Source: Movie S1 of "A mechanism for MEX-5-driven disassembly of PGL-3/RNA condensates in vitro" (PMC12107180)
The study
The authors ask how the RNA-binding protein MEX-5 affects P granules, membrane-less bodies of protein and RNA in the germ lineage of the nematode C. elegans. Most of the work uses purified proteins and RNA; this movie is from living worms.

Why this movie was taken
It gives the in vivo background, covering oocytes, the oocyte-to-embryo transition and the one-cell embryo. No treatment is mentioned. Left panel: a PGL protein (P granule component) tagged with mCherry. Middle: MEX-5 tagged with EGFP. Right: merge, PGL magenta, MEX-5 green. The printed label says PGL-1-mCherry, while the caption and strain list say PGL-3-mCherry; which is right is unclear. The printed clock runs from 11 to 42 min, about 1 min per frame. Scale bar 50 µm.

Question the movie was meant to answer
Where are MEX-5 and the PGL protein in oocytes and early embryos, and does either distribution change over time?

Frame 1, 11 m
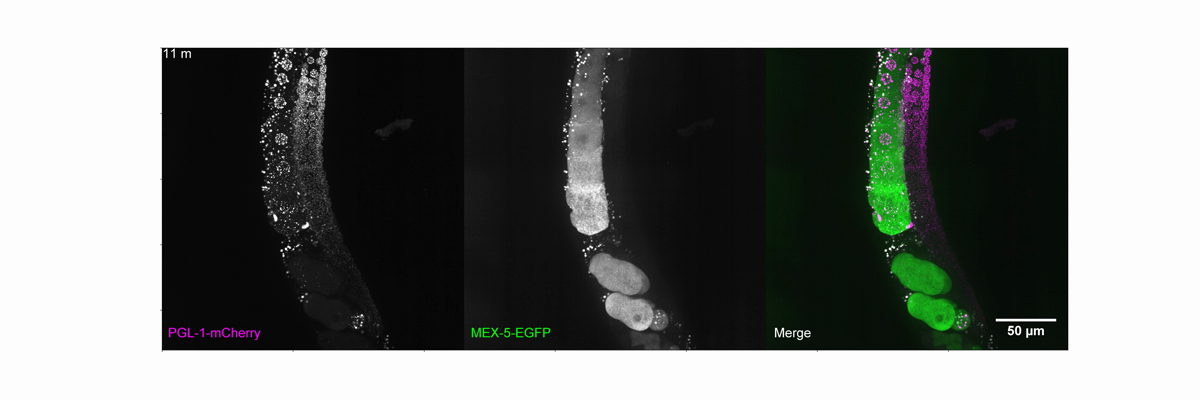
This is the germline of a living C. elegans hermaphrodite, where germ cells mature into oocytes that are ovulated through the spermatheca, fertilised and passed into the uterus. P granules carry germline RNAs and proteins and normally sit on germ-cell nuclei, dispersing into the cytoplasm late in oogenesis. From other work, MEX-5 enriches in the anterior cytoplasm of the zygote as P granules gather posteriorly, and so reach the germline daughter. The movie asks where MEX-5 and PGL lie across this transition, and when they separate.

Now, the smaller germ cells in the neighbouring gonad arm carry PGL around their nuclei but little MEX-5. The oocytes, in single file, contain abundant cytoplasmic MEX-5, stepping up about 1.5-fold over the last four toward the spermatheca, so MEX-5 probably accumulates as they mature. PGL granules ring the nuclei of younger oocytes but look looser and more scattered in the oldest. The youngest embryo, next to the spermatheca, still mixes both proteins: MEX-5 is even and small, faint PGL granules are scattered through the cell. The older embryo, probably at about the four-cell stage, is already segregated: its large cells are MEX-5-rich with little PGL, while one small, MEX-5-poorer cell, probably the germline blastomere, holds bright PGL granules and some MEX-5 puncta. Specks outside the oocytes that appear in both channels are probably autofluorescent gut granules, not P granules.

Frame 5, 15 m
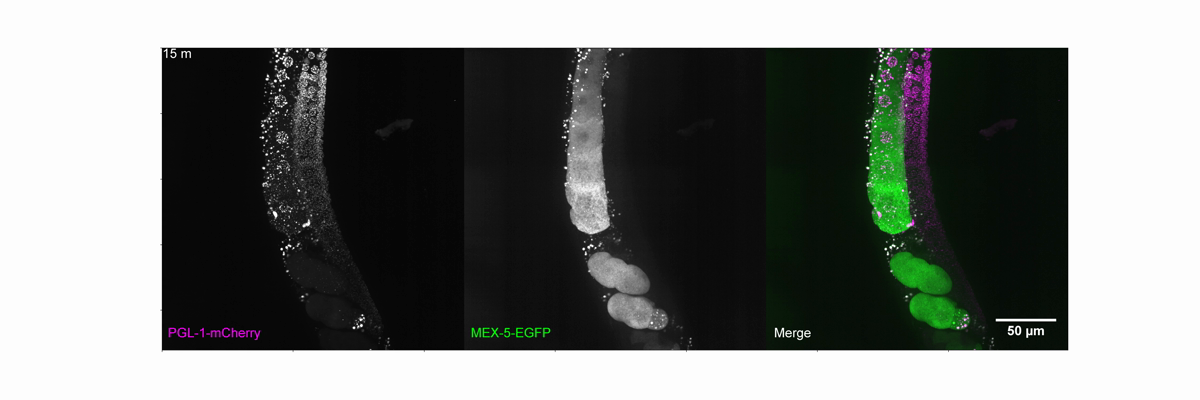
The youngest embryo is actively changing shape while its proteins are still largely mixed. A shallow furrow indents its spermathecal end by 12–13 min, relaxes by 14, and new ones appear farther along at 15. In other work, such transient furrows come from actomyosin contractions of the cortex during meiotic anaphase or, later, pseudocleavage; uterine squeezing is also possible. Small, faint PGL granules stay scattered through the whole cell, as in other zygotes before polarisation (PMC5262379). MEX-5 is even at 11–13 min, then becomes about 1.2-fold higher in the spermathecal half by 14–15, perhaps the first sign of an axis.

In the older embryo, the MEX-5-rich cell beside the germline blastomere loses its dark, MEX-5-excluding nucleus by 15 min, probably because its nuclear envelope breaks down for mitosis, although the nucleus could have left focus. MEX-5 in these somatic cells also begins to dim. The small germline cell keeps the PGL granules, which shift toward the side away from the MEX-5-rich cells; some of its MEX-5 puncta coincide with them and others lie apart. The oldest oocyte keeps its loose PGL ring and has not ovulated.

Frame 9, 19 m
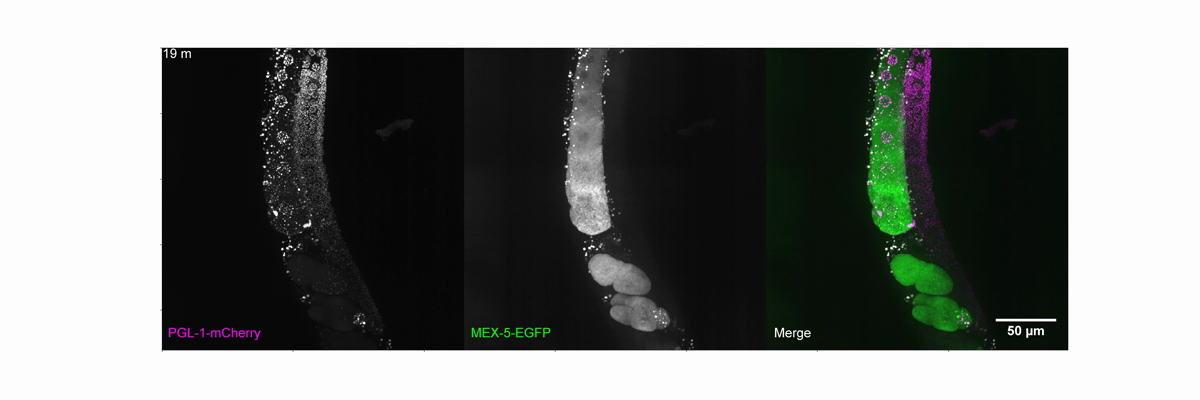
The youngest embryo is establishing its anterior-posterior axis, with both proteins moving during the furrowing. Its several shallow furrows give way to one deep constriction near mid-length by 17 min, which persists to 19. In other zygotes, a pseudocleavage furrow forms as cortical actomyosin flows toward the anterior, so this timing favours pseudocleavage over meiotic ruffling or brief uterine squeezing; only later relaxation would rule out cytokinesis. Small PGL granules, scattered at 15 min, are concentrated in the half away from the spermatheca by 17–18, marking it as the presumptive posterior. MEX-5 rises in the opposite half and falls there, from about 1.2-fold to 1.5-fold. In other work, PAR-1 kinase makes posterior MEX-5 diffuse faster, so it accumulates anteriorly (PMC5262379).

In the older embryo, the somatic cell farthest from the germline blastomere divides: its outer edge indents at 17 min and a cleft separates two daughters by 18–19. Both inherit MEX-5 and show no bright PGL granules. The cell beside the germline blastomere, which lost its nucleus earlier, shows MEX-5 puncta from 16 min, perhaps at spindle poles. Somatic MEX-5 keeps dimming while the germline cell's diffuse MEX-5 holds steady, which suggests somatic degradation rather than bleaching. The oldest oocyte remains unovulated.

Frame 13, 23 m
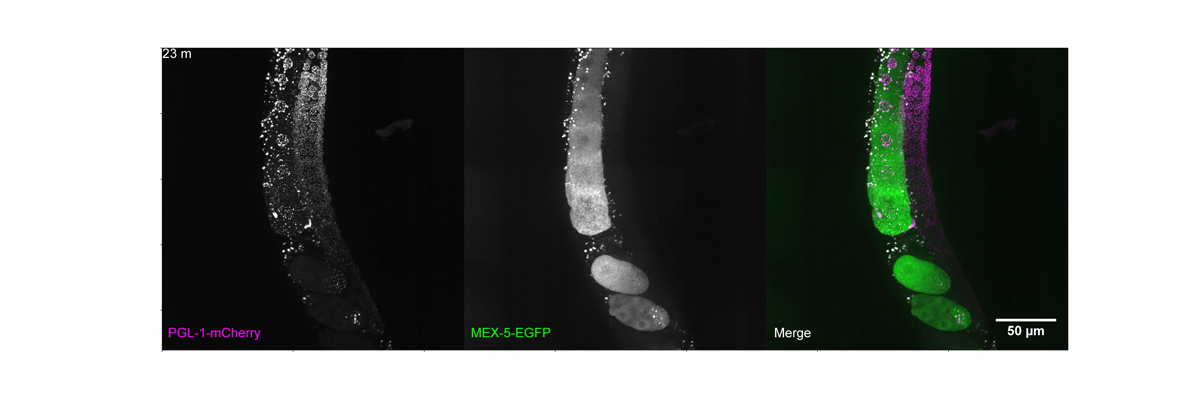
The youngest embryo is a polarising zygote: its mid-length constriction becomes shallow by 20 min and is gone by 21 without dividing the cell, which confirms pseudocleavage and rules out cytokinesis. MEX-5 keeps building in the spermathecal, anterior half, reaching about 1.7 times the posterior level, and PGL granules brighten in the posterior half, where some now stand out in the merge. The two proteins are therefore separating further within one undivided cytoplasm. In other work, zygotes lacking MEX-5 and its homolog MEX-6 keep small granules everywhere; MEX-5 may limit RNA for the scaffold MEG-3, while a competing model has it compete with PGL-3 itself (PMC5262379). A faint MEX-5-poor disc in the anterior half is probably a pronucleus.

In the older embryo, MEX-5-excluding nuclei reappear in somatic cells by 21–23 min, now two beside the germline cell, so that neighbour has probably divided too. Somatic MEX-5 has fallen by about half by 20 min and continues down while the zygote stays bright, suggesting somatic degradation, though a focus change could contribute. In the germline cell the PGL granules gather near its middle and the MEX-5 puncta no longer coincide with most of them. The oocytes show no clear change.

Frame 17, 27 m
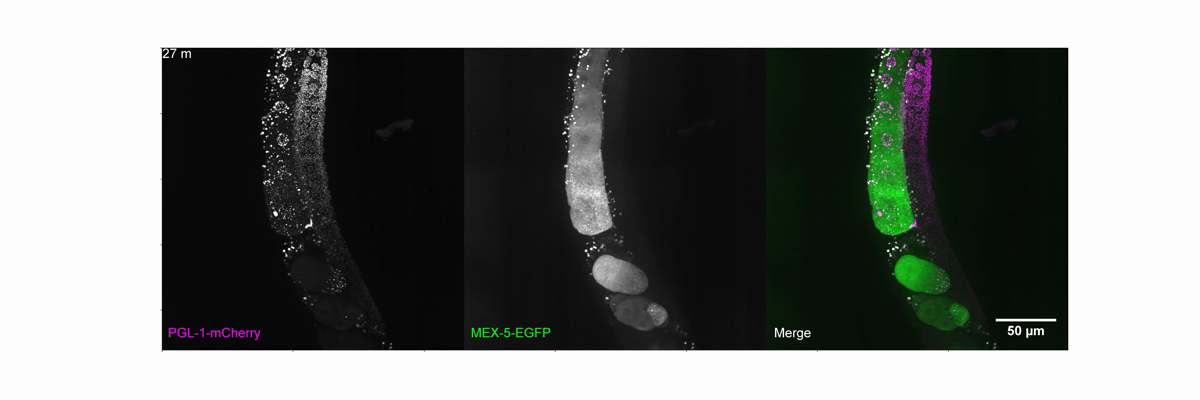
The zygote is strengthening its anterior-posterior axis while remaining a single cell. MEX-5 now falls off clearly near mid-length, reaching about twice as much in the anterior as in the posterior, where it drops further. PGL granules brighten in the posterior half while the last ones disappear from the anterior, as expected if they dissolve in one half and grow in the other. MEX-5 puncta also become visible in the posterior by 26–27 min, most of them on or beside PGL granules, so low posterior MEX-5 does not mean none. The faint anterior disc fades after 24 min, so its identity as a pronucleus remains uncertain.

In the older embryo, somatic MEX-5 keeps dimming while the cell at the germline end retains it and now stands out as the MEX-5-richer cell, the reverse of the earlier pattern. Because that cell and the zygote stay bright, bleaching alone is unlikely. In other work, the ubiquitin-ligase subunit ZIF-1 removes PIE-1 from somatic cells and is repressed in the germ lineage (PMC6288838); a similar route probably removes MEX-5 here. PGL granules nearly vanish from that MEX-5-rich cell by 26–27 min, and a few appear just outside its border at 27, perhaps the start of a germline division or movement out of focus. Oocytes remain unovulated.

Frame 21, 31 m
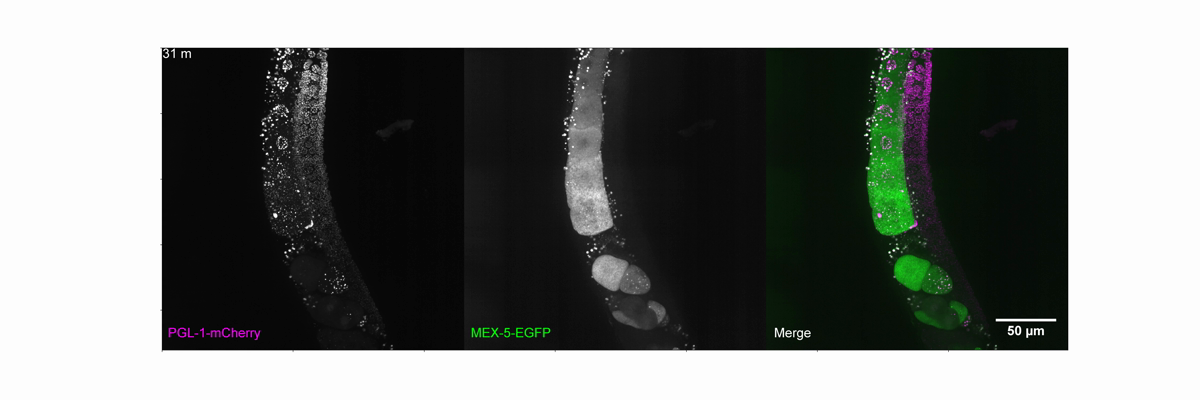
The zygote turns its anterior-posterior polarity into two unequal cells. A constriction toward its posterior side at 28 min becomes a complete boundary by 29, and unlike pseudocleavage it persists. The larger anterior daughter, AB, inherits most MEX-5, while the smaller P1 inherits the PGL granules and a dimmer pool of MEX-5. P1's granules become brighter by 30–31 min, perhaps through growth or fusion. Most of its MEX-5 puncta, 70–90%, sit on PGL granules, about twice the overlap expected by chance. Bleed-through is unlikely because PGL-bright germ cells in the neighbouring arm lack matching MEX-5 signal. Low cytoplasmic MEX-5 therefore coexists with local enrichment in P granules. P1's diffuse MEX-5 evens out by 31.

In the older embryo, the germline blastomere has probably divided asymmetrically: from 28 min PGL granules lie in a separate, dim, rounded cell at the tip, beyond a MEX-5-rich crescent-shaped cell. That dim cell is probably the new germline daughter and the crescent its somatic sister. A second MEX-5-rich cell appears along the embryo's edge, perhaps entering focus, so somatic loss is not uniform. Two somatic nuclei, dark until 30 min, fill with PGL-channel signal at 31, probably as their envelopes break down for another division. The oocytes are not visibly changed.

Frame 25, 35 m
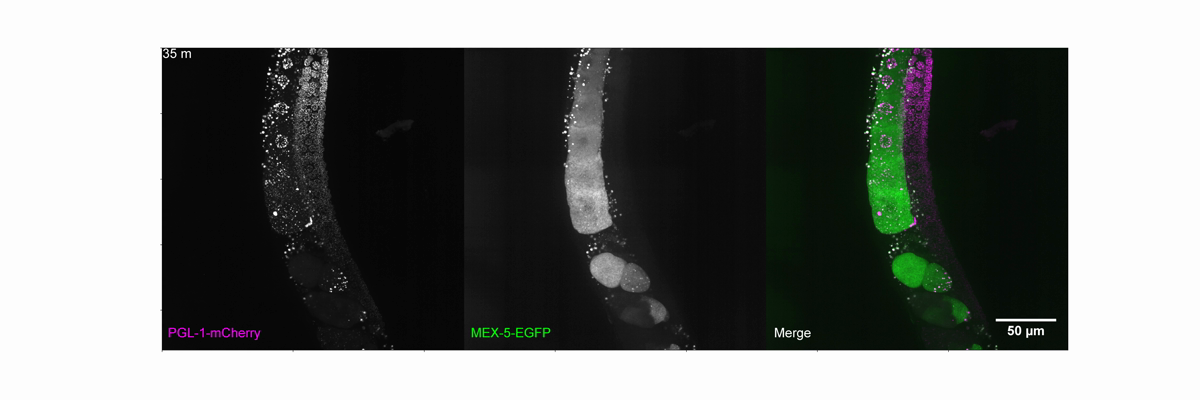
The two-cell embryo now seems to be preparing P1 for another asymmetric division. P1's PGL granules, scattered through the cell at 31 min, collect toward its posterior and outer edge by 33–35, away from AB. In other work, P1 re-establishes polarity and its P granules again gather posteriorly before it divides. P1's diffuse MEX-5, nearly even at 31–32, starts to rise on the AB-facing side again and is about 1.2-fold higher there by 35, so both proteins are repolarising together. Its MEX-5 puncta persist at similar brightness, and most still sit on PGL granules, so MEX-5 remains associated with P granules as they move. AB stays uniformly MEX-5-rich and lengthens slightly; no furrow has formed in either cell.

In the older embryo, the MEX-5-rich cell along the edge shrinks, then nearly vanishes between 34 and 35 min. That final drop is probably too abrupt for degradation: the rest of the embryo shifts at the same moment and the MEX-5-rich cell beside the PGL granules broadens, so a turn or a change of focal plane is likelier. The PGL granules remain in the separate, dim cell at the tip. The oldest oocyte remains unovulated.

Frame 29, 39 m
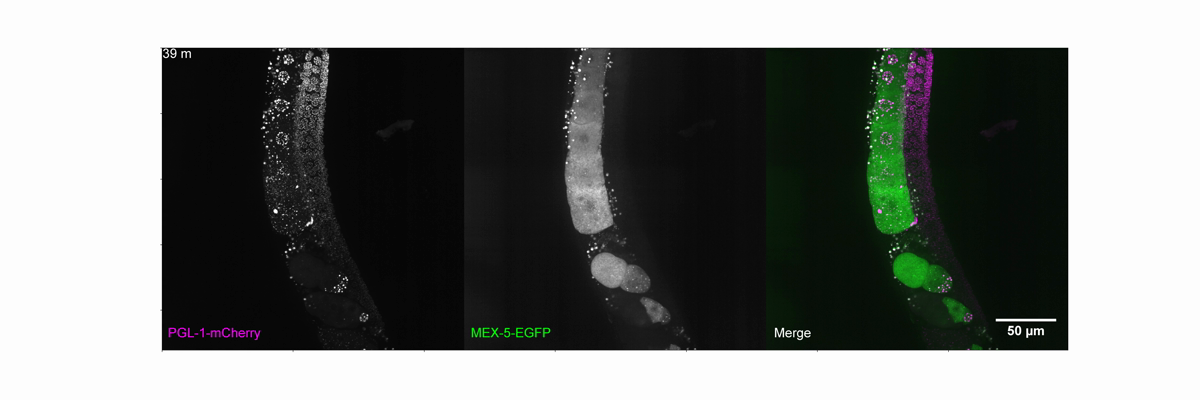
P1 is separating its contents before it divides. Its PGL granules gather more tightly at the posterior edge until none of the bright ones lies in the AB-facing half at 39 min, while diffuse MEX-5 stays about 1.3-fold higher on the side facing AB. This repeats the zygote's opposing pattern on a smaller scale and would let one daughter inherit most of the P granules. In other work, PAR-1 drives the zygote's MEX-5 gradient (PMC5262379), and probably acts here too. MEX-5 puncta do not all follow: about 40% remain in the AB-facing half, where no bright PGL granules are left, so some lie outside P granules. AB stays MEX-5-rich and PGL-poor and continues to lengthen, and neither cell has visibly divided.

In the older embryo, PGL granules in the small tip cell condense at 36 min into a compact cluster that is a complete ring by 37, next to the MEX-5-rich cell. This further favours a completed asymmetric germline division, although cleavage itself was not resolved. The ring probably marks granules docking on the new germline nucleus, as in other P-lineage cells. Its MEX-5-rich neighbour shows a dark nucleus at 37–39, and the remaining somatic cells are almost without MEX-5.

The oldest oocyte is still unovulated, so the segregation remains confined to the embryos.

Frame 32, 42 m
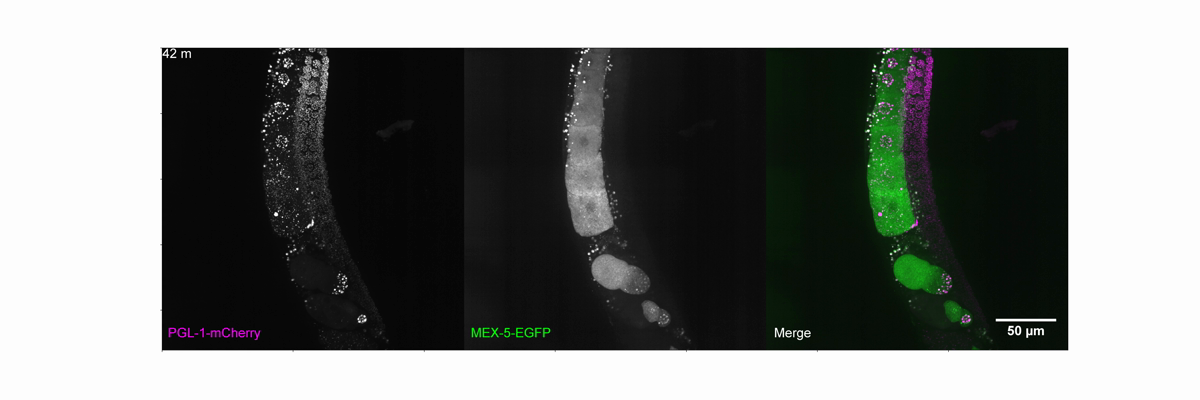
P1 sharpens its internal polarity while both cells of the younger embryo remain undivided. MEX-5 reaches about 1.4-fold higher on P1's AB-facing side by 42 min as its posterior level falls, and PGL granules stay in an arc along the posterior edge, strengthening the case for an asymmetric division ahead. The border between AB and P1 blurs at 40–42, so AB overlapping P1 in depth may exaggerate the gradient. AB remains elongated and the notch between the cells smooths; this could be anaphase elongation or simply a tilt, and without a furrow or visible chromosomes I cannot choose.

In the older embryo, the putative germline daughter now appears as a distinct rounded cell with dimmer MEX-5 and a compact, brightening PGL ring, further supporting a completed asymmetric division. MEX-5 puncta appear within this ring at 40–42 and partly coincide with it, so here too low diffuse MEX-5 coexists with MEX-5 at P granules. Its MEX-5-rich neighbour shows a dark nucleus at 40 min that is gone by 41, then looks smaller and rounder at 42, perhaps entering mitosis or shifting focus.

The oldest oocyte remains unovulated, with MEX-5 and PGL sharing its cytoplasm. Across the movie, their opposing cell-scale distributions emerge in the zygote and recur in P1.

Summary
In the C. elegans germline, MEX-5 is higher in oocytes nearer the spermatheca, while PGL granules leave the nuclear surface and scatter. Both proteins thus share one cytoplasm before fertilisation, and the zygote must separate them. Here the youngest embryo stayed largely mixed at 11-15 min, with shallow furrows and small PGL granules throughout, then formed a pseudocleavage furrow at 17-19 min that was gone by 21. PGL granules were concentrated posteriorly by 17-18 min, during this furrow, while MEX-5 rose anteriorly: its anterior-to-posterior ratio went from about 1.05 at 11-13 to 1.5 at 19 and 2.0 at 27. In other work, PAR-1 drives this gradient, and MEX-5 and MEX-6 restrict P granules to the posterior, probably by limiting RNA for MEG-3 (PMC5262379). At 28-29 min, cleavage gave MEX-5-rich AB and smaller P1 with the PGL granules. P1 then repeated the pattern: granules moved to its posterior edge from 33 min, and MEX-5 rose on the AB-facing side from about 35. In the older embryo, somatic MEX-5 dimmed from about 13-15 min and had halved by 20, and the germline blastomere probably divided asymmetrically by 28, leaving a PGL ring in one small cell by 37.

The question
The movie answers the question partly: clearly for the zygote and two-cell embryo, less so for the oocyte-to-embryo transition. In oocytes, MEX-5 is throughout the cytoplasm and PGL granules are perinuclear or scattered, with no cell-scale opposition from 11 to 42 min. In the youngest embryo, the distributions do change: mixed at 11-15, opposed from about 18 and more strongly by 27, divided between AB and P1 at 29, and opposed again within P1 from about 35. Opposition is not exclusion, since P1 keeps some MEX-5. No ovulation or fertilisation was captured, so oocyte and embryo are compared between individuals. The movie shows correlation, not that MEX-5 dissolves P granules.

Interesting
First, MEX-5 puncta persist in P1 from 29 to 42 min. Most sit on PGL granules (70-90% at 29-31, above chance), and by 39-42 more than half still do, while others stay behind as the granules move posteriorly. In the older germline cell, the overlap is strong at 13-17, lost at 20-26, and returns in its daughter's ring at 40-42. MEX-5 may join P granules at some cell-cycle stages even where its cytoplasmic level is low. Moderately sure; high-resolution stacks with single-label controls, and RNA-binding-mutant MEX-5, would test this.

Second, somatic cells of the older embryo lose MEX-5 while its germline cell keeps it (13-25 min), yet one MEX-5-rich sister probably arises later beside the PGL-rich cell. This suggests that degradation begins after cells leave the germ lineage. Fairly sure of the dimming, less of the lineage; full-volume tracing with zif-1 RNAi would test it.

Third, the oldest oocyte does not ovulate in 31 min, longer than the roughly 20 min typical of other work (PMC6473838). Its MEX-5 dims by about a quarter, more than in younger oocytes, and its fine speckle weakens slightly, so MEX-5 is not seen to accumulate during imaging. Mounting may have stalled ovulation, and imaging stress alone can change oocyte granules (PMC9434235). I am unsure, because focus could drift; z-stacks in freely ovulating worms would help.

